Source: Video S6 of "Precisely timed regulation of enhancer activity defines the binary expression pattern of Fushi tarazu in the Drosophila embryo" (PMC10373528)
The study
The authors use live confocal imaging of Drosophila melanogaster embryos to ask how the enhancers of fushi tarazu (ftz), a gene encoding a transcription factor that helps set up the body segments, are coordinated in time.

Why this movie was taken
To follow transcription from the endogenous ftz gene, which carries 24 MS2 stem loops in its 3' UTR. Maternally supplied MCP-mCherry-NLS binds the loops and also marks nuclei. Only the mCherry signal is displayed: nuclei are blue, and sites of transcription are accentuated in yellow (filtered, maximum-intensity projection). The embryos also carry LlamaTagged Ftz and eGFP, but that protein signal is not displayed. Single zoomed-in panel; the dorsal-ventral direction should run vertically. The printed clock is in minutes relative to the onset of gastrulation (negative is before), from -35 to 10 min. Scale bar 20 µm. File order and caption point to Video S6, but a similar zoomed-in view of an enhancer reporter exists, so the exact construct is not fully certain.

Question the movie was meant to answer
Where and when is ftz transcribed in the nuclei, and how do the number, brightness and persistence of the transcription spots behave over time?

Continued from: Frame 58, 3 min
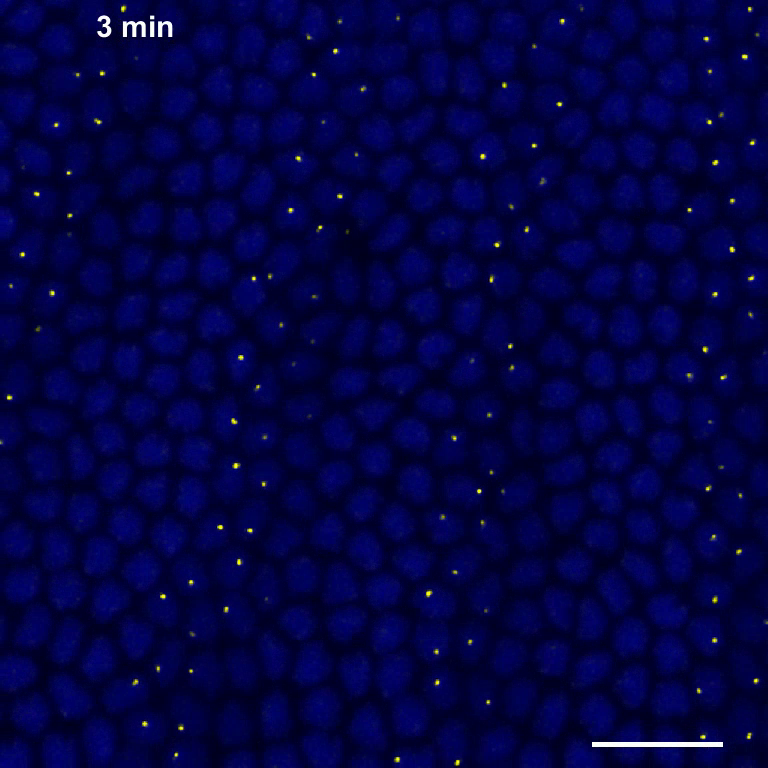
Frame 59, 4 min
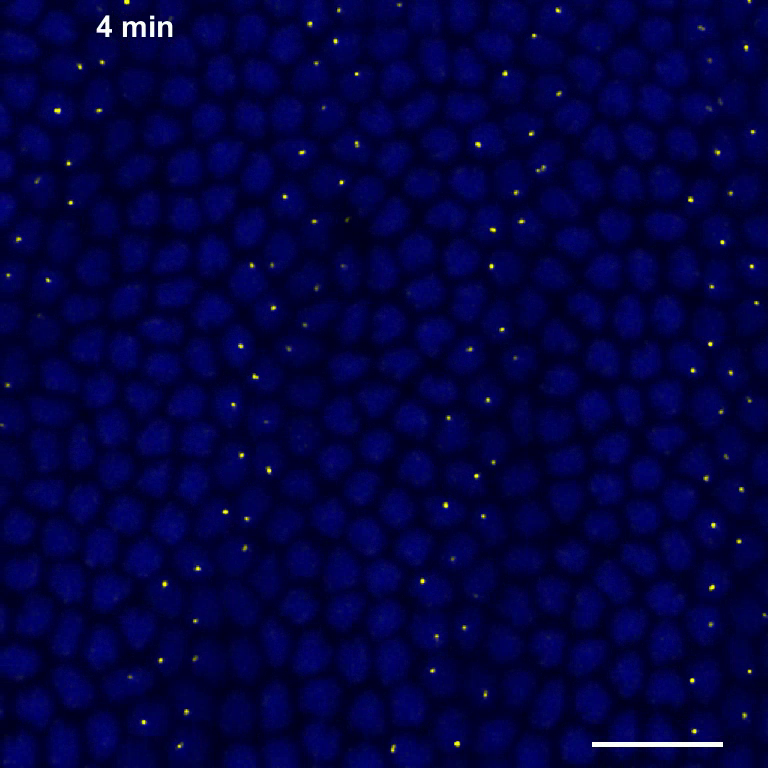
The embryo is holding its four ftz stripes at about 100 clear loci, and trimming of the second stripe has become uneven rather than advancing steadily. Midway along its flank away from the first stripe, several loci that had dropped to faint are still weakly active, one nucleus farther out shows a new faint spot, and two loci nearby have brightened. Occasional initiation would keep replacing released RNA, so the earlier dimming was at least partly a lull, weakening my case for a clean repressor front. Farther along that flank, however, one bright locus disappears and another fades.

The fourth stripe changes more abruptly: at one dorsal-ventral end, three or four neighbouring loci dim together while the rest stays bright. Shared loss of drive is possible, but tilting out of focus could contribute. In the third stripe, several facing-flank and core loci strengthen, probably renewed bursts.

Nuclei shift another 1.5 to 2.5 µm together, largely keeping their neighbours, so stripes still change mainly through switching in individual nuclei.

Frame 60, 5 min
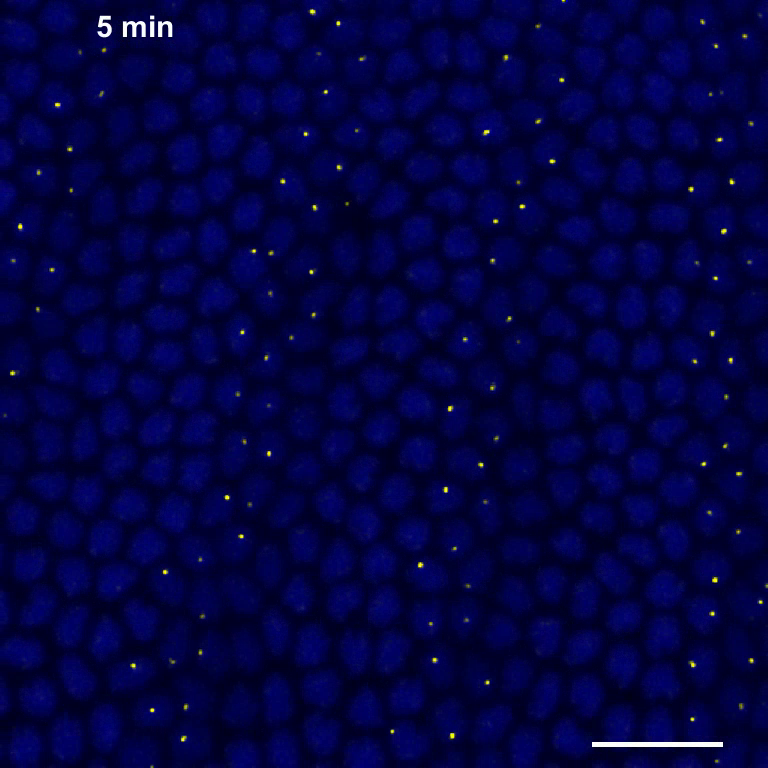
The embryo keeps its four ftz stripes, with about 95 to 100 loci firing, and the second stripe's edge is recovering where I had read advancing repression. Midway along its flank away from the first stripe, two faint loci have become bright and a third stays on, while one nearby has gone dark. Several loci nearer the core or facing flank dim instead. That is the reverse of an inward-moving repressor front, so these flank nuclei probably remain competent and fire intermittently, with initiation resuming after a lull.

The fourth stripe's dimmed end partly recovers: one locus is clearly bright again, another is somewhat brighter, and a neighbouring faint pair is not. Lasting shutdown there is therefore less likely. In the first stripe, several loci weaken toward one end, mostly on the flank facing the second, while two farther from that flank strengthen; one minute cannot tell trimming from pausing.

Nuclei shift another 2 µm or so together, with no fold visible.

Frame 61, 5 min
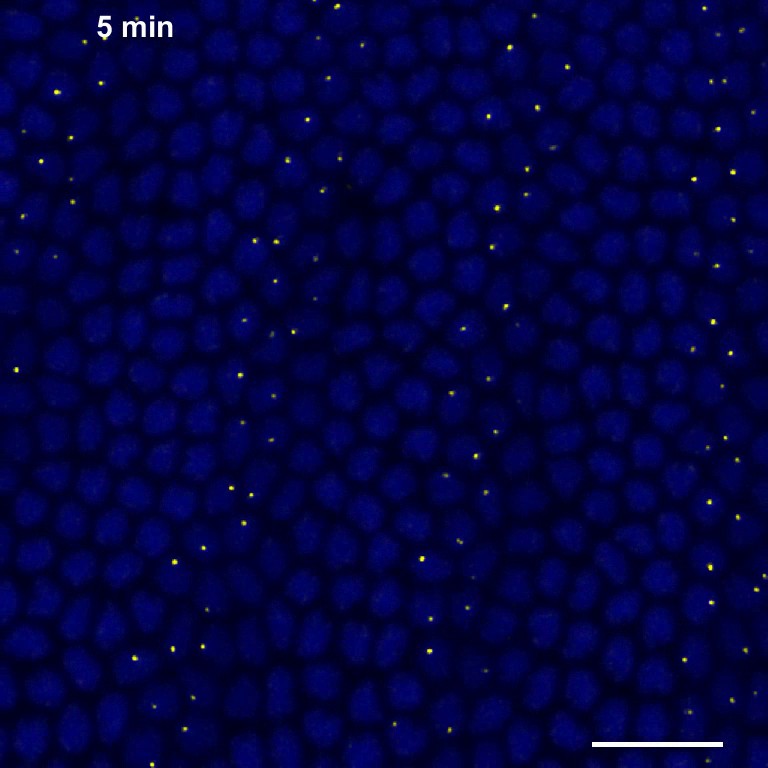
The embryo keeps four ftz stripes at about 90 clear loci, while the second stripe's flank away from the first weakens again. Midway along it, two loci dim sharply, a couple toward one end fade less, and the outermost faint one is lost. I gave too much weight to recovery there: it was transient for at least some loci. A neighbour has brightened, however, so intermittent initiation still shapes the edge, on top of falling drive or repression that lengthens the pauses.

The third stripe loses more than it gains: one far-flank locus drops from bright to faint and several core loci dim, while a few elsewhere brighten modestly. The first stripe gains as many strong loci as it loses, which argues against a uniform, tissue-wide loss of activator.

At the fourth stripe's earlier dimmed end, two faint spots about 2 µm apart are both clearer, supporting a lull there. They sit at the facing edges of two adjacent nuclei, so these are two neighbouring cells each firing its own locus.

Nuclei shift another 2 µm or so along dorsal-ventral, mostly keeping their neighbours, with no fold visible.

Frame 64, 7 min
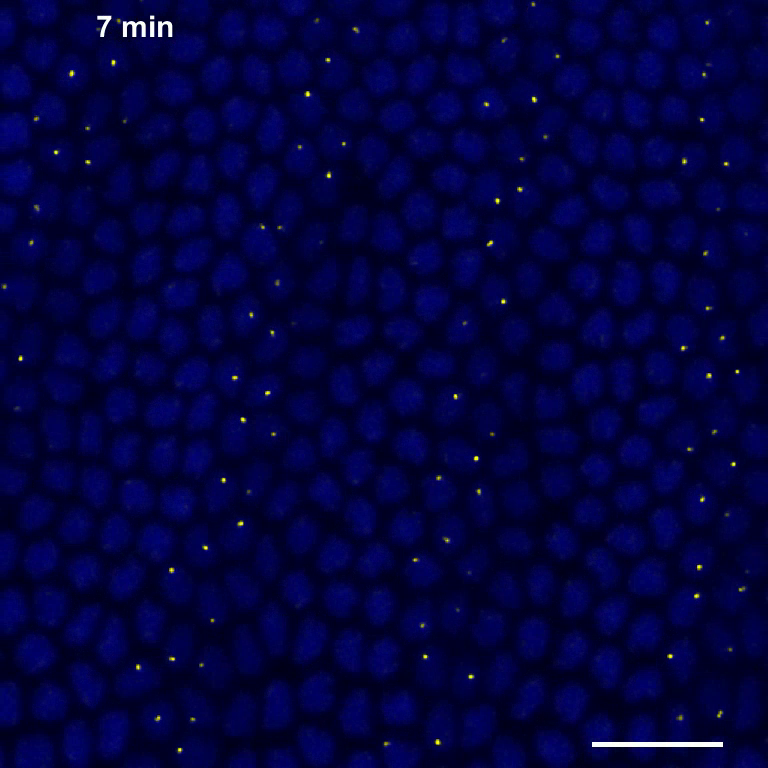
The embryo still maintains four ftz stripes, but loci drop from about 90 to about 80, and the tissue beneath them is now deforming. The shared slide along dorsal-ventral stalls: nuclei toward the leading end still move outward by about 2 µm, while those at the other end turn back by 1 to 3 µm, and the lateral edges draw in by 1 to 2 µm. In about two minutes the tissue stretches about 4% along dorsal-ventral and shortens about 3% across it, which whole-embryo drift cannot explain. Other work shows the invaginating mesoderm pulling the neighbouring ectoderm in this way [PMC11081494], although no furrow is visible here.

Midway along the second stripe's flank away from the first, a bright locus fades stepwise to almost nothing, one faint locus outside it disappears and another nearly does, while loci nearer the core brighten. Nuclei on that outer flank, about a dozen of which fired at -7 min, are now silent. The earlier recoveries there were therefore passing, and the net retreat is lasting so far, as advancing repression or lost activation would predict.

In the third stripe, one far-flank locus becomes bright while others fade. Bursting thus continues during tissue deformation, with stripe identity still held by switching in individual nuclei.

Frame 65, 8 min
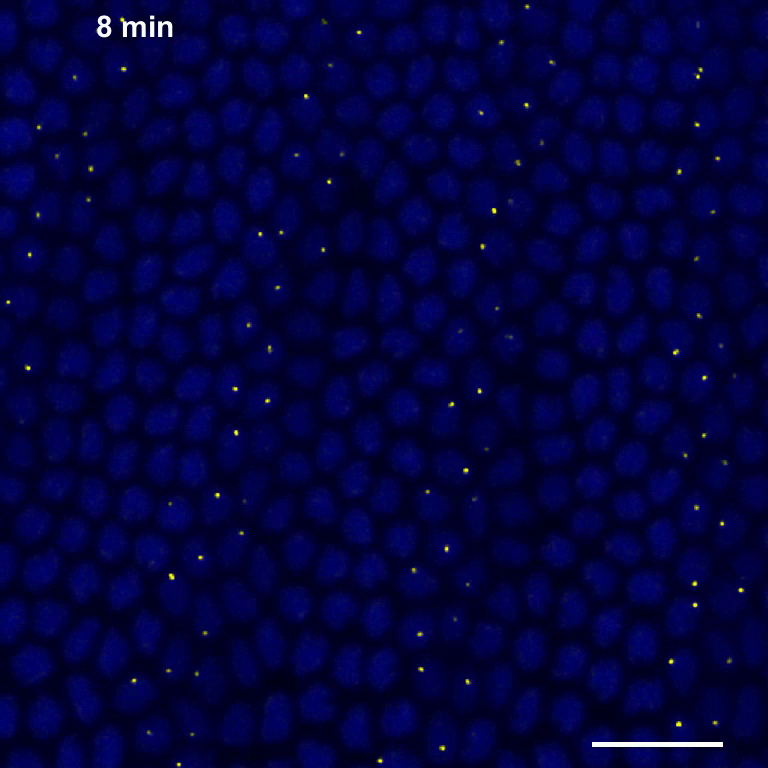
The embryo keeps four ftz stripes, with about 75 loci firing, and the third is again losing transcription along its side away from the first stripe. Three well-separated loci there drop from bright to faint within a minute, while most core loci persist and two toward one dorsal-ventral end brighten. That bias suggests initiation is falling off first on this side, probably through repression or waning drive. The loss is not clean, however: another nucleus near that flank goes from almost nothing to bright, so some cells there remain competent.

The second stripe behaves unevenly too. One far-flank locus brightens strongly while two midway along that flank nearly or fully disappear, and one facing-flank nucleus newly fires.

The whole tissue has now reversed: nuclei move together along dorsal-ventral opposite to their slide of 1 to 6 min, about 2 µm at the new leading end but under 1 µm at the other, and the tissue stretches about another 1%. A steady one-way pull would not reverse, so the changing balance of gastrulation forces, perhaps with some rolling of the embryo, is likelier. The gradient still implies real strain.

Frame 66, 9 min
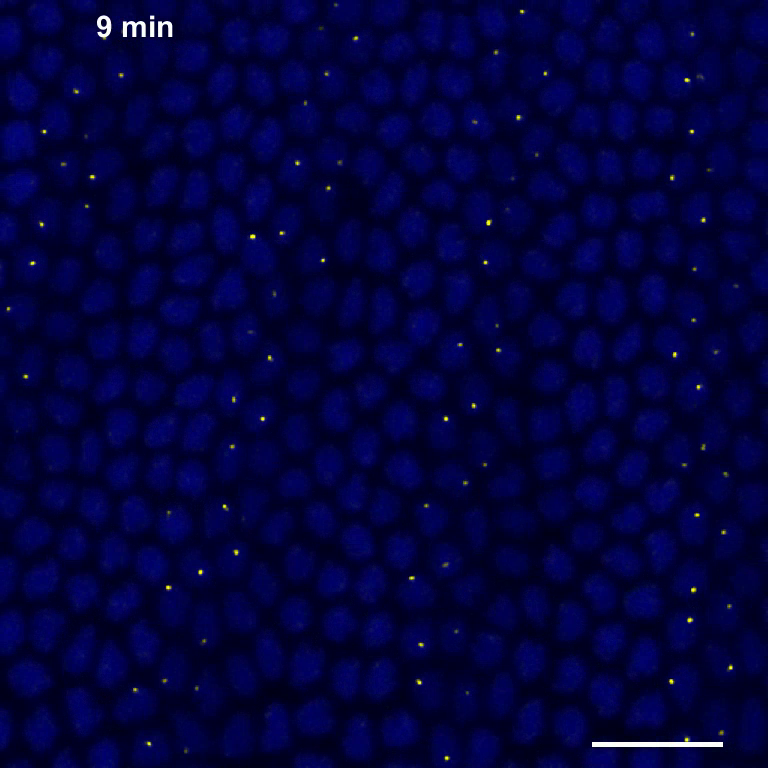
The embryo keeps its four ftz stripes, with about 65 to 70 clear loci, and the third stripe is still losing output mainly on its side away from the first. Along its half nearer the leading dorsal-ventral end, three bright loci in or near that flank drop to weak signals within a minute and two already faint ones vanish, while most facing-flank neighbours stay bright. Nascent RNA is probably running off without enough new initiation, through repression or waning activation. Some cells resist: midway along the stripe, a far-flank locus goes from faint to bright and another nearby strengthens.

The second and fourth stripes also lose some output but show no matching one-sided loss. In each, some loci fade while others brighten, so bursting continues and surviving cells probably still have effective enhancer drive, perhaps autoregulatory.

Nuclei keep moving in the reversed direction, 1 to 2.5 µm along dorsal-ventral, fastest around the middle of the third stripe. This uneven motion fits continuing gastrulation strain better than rigid drift, though the end-to-end stretching is weaker.

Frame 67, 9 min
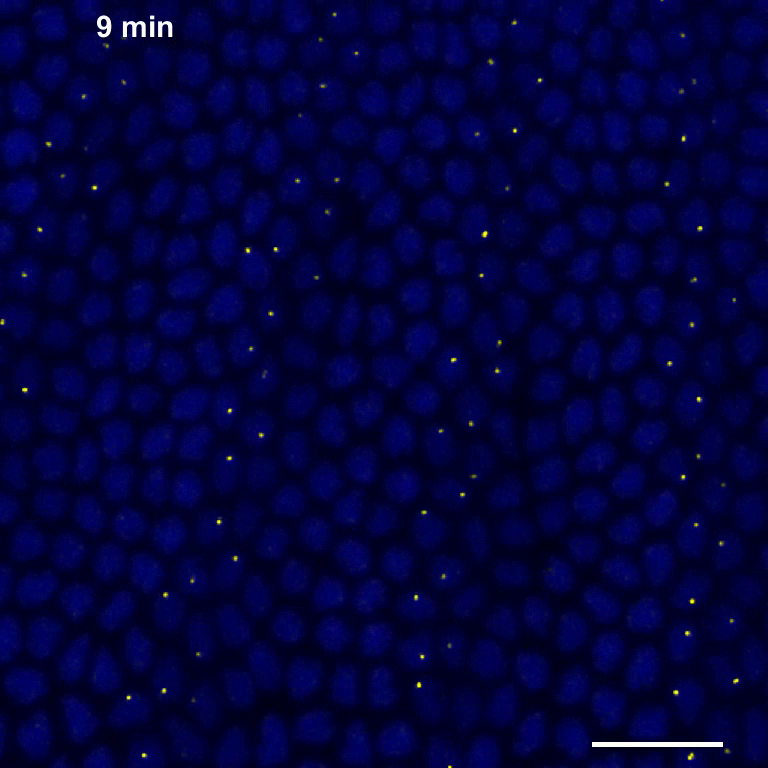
The embryo keeps its four ftz stripes and its overall output has levelled, with about 70 clear loci, so what changes within this minute is mostly which nuclei burst. In the second stripe some loci on or near the flank away from the first weaken, one from bright to a faint, closely spaced pair, while loci nearer the core and facing flank become clear. The pair is probably the two sister copies of one tagged locus. The small far-side bias would fit renewed repression or waning activation at the edge, but earlier lulls here recovered, and the stripe's total changes little. These edge nuclei are also dim in MCP-mCherry, so some loss could be sinking.

The third stripe's trimming has slowed: a few faint far-flank loci vanish, but most clear ones persist and several midway along it strengthen. In the fourth, one bright locus near an end fades and faint outer ones disappear, yet others switch on and the stripe brightens slightly overall.

Nuclei keep sliding together about 1 to 3 µm along dorsal-ventral, generally farthest midway along the stripes. The tissue no longer stretches measurably, so the deformation has paused while the slide continues.

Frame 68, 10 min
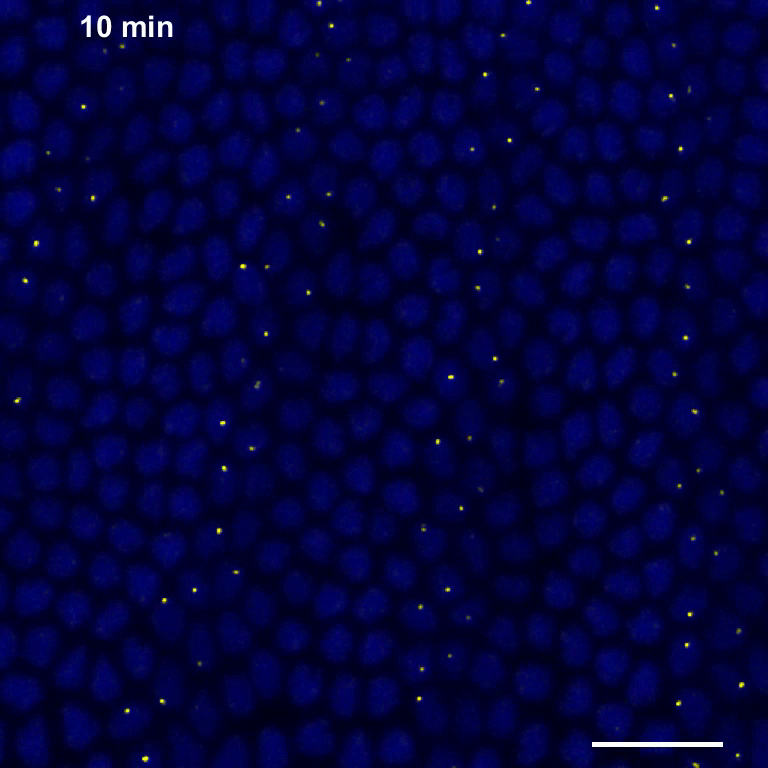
The embryo keeps its four ftz stripes and holds its output: about 70 loci fire, as they did a minute ago, and each stripe is level or slightly brighter overall. In the second stripe a core locus weakens and another near its facing flank nearly vanishes, while a faint far-side locus and several others strengthen. I therefore do not read that flank's latest dip as the start of steady trimming. The closely spaced pair there persists and brightens, probably sister copies firing together.

The other stripes do the same on a small scale: a few loci dim or go dark, slightly more brighten or switch on, including one near an end of the fourth. Ordinary bursting would produce this exchange, so the decline seen since gastrulation onset has at least paused. Nuclear MCP-mCherry is unchanged over this minute, so the spots can be compared.

The surviving loci still mark narrow, separate stripes, mostly one to two nuclei wide, while nuclei slide unevenly, about 0.5 to 3 µm. This late persistence fits autoregulation maintaining a refined pattern, but the signal cannot identify the enhancer responsible.

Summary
The ftz gene integrates positional activators and repressors, and other work shows that Ftz later sustains its own transcription. MCP-mCherry on nascent MS2 RNA shows only the resulting output. At -35 min about a dozen loci were bright. Nuclei were then recruited into a broad, patchy domain that peaked near -27 min at about 85 loci and partly shut down, to about 60 by -24 min. From -19 min the embryo rebuilt activity as stripes. Four were clear by -14 min, and activity plateaued at about 130 loci between -7 and -3 min.

As the stripes formed, nuclei on their flanks facing the first stripe switched on while those on the opposite flanks switched off, probably under shifting repressors. The second and third stripes moved about 8 and 11 µm this way, one to two nuclei, with little nuclear movement until gastrulation. After -3 min the stripes narrowed and output fell by nearly half, to about 70 loci, then held level from 9 to 10 min. Meanwhile the tissue slid about 12 µm along dorsal-ventral, reversed after about 6 min, and was stretched about 9% in that direction, probably by gastrulation forces. Surviving loci still marked four separate stripes, which fits autoregulation but does not prove it.

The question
The movie answers most of this. It shows where and when: scattered nuclei at -35 min, four stripes by -14 min, continuous stripes with mostly silent interstripes from -10 to -3 min, and sparser, narrower stripes at 10 min. Spot number rises, dips, rises again, declines and levels. Persistence changes too. Of loci firing at -29 or -24 min, only about a fifth stayed detectable in every frame for the next five minutes; at -14 min it was about 60%, and at -8 min nearly 80%. A single dark frame is not shutdown, because many dimmed loci recovered. Nearly every active nucleus has one site, so probably one allele is tagged.

Brightness is answered only qualitatively, because spots are filtered and accentuated. Nuclear MCP-mCherry also falls more in stripe nuclei than between stripes after about -10 min, through sinking or perhaps export with the tagged RNA, so late dimming may be partly optical. Which enhancer drives each phase cannot be read from endogenous output alone.

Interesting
1. *The early domain partly collapsed before stripes formed (-27 to -24 min).* This could be a gap between early drive and later activation, or repressors carving the domain. In the study's zebra-reporter movie, spots thin steadily from -42 min to few by gastrulation, while in what is probably its autoregulatory-reporter movie few fire before about -18 min. That makes a gap plausible, though those are other embryos. I am sure of the dip, less so of its cause. ftz also has stripe-specific elements [PMC12752513], so deletions of each class should be compared live.

2. *Stripes exchanged nuclei with a lasting directional bias (-21 to 10 min).* About two dozen nuclei on the far flanks of the second and third stripes fired at -7 min; by 5 min none did, while a similar number on the facing flanks kept firing to the end. Single dimmings often reversed, but the retreat did not. I am confident of the shift. It matches the anterior shifts of pair-rule stripes described elsewhere [PMC5633203], if the first stripe is the anterior one. Imaging ftz transcription with tagged Hairy or Even-skipped in tracked nuclei, and in mutants, would test whether repressor arrival precedes shutoff.

3. *Neighbouring loci sometimes dimmed together and recovered (third stripe near -5 min; fourth stripe at 4 to 5 min).* They may share fluctuating inputs, but chance or focus could explain it. My confidence is low. Correlating burst traces between neighbours, against distant pairs and a second-colour constitutive reporter at a control locus, would separate these.

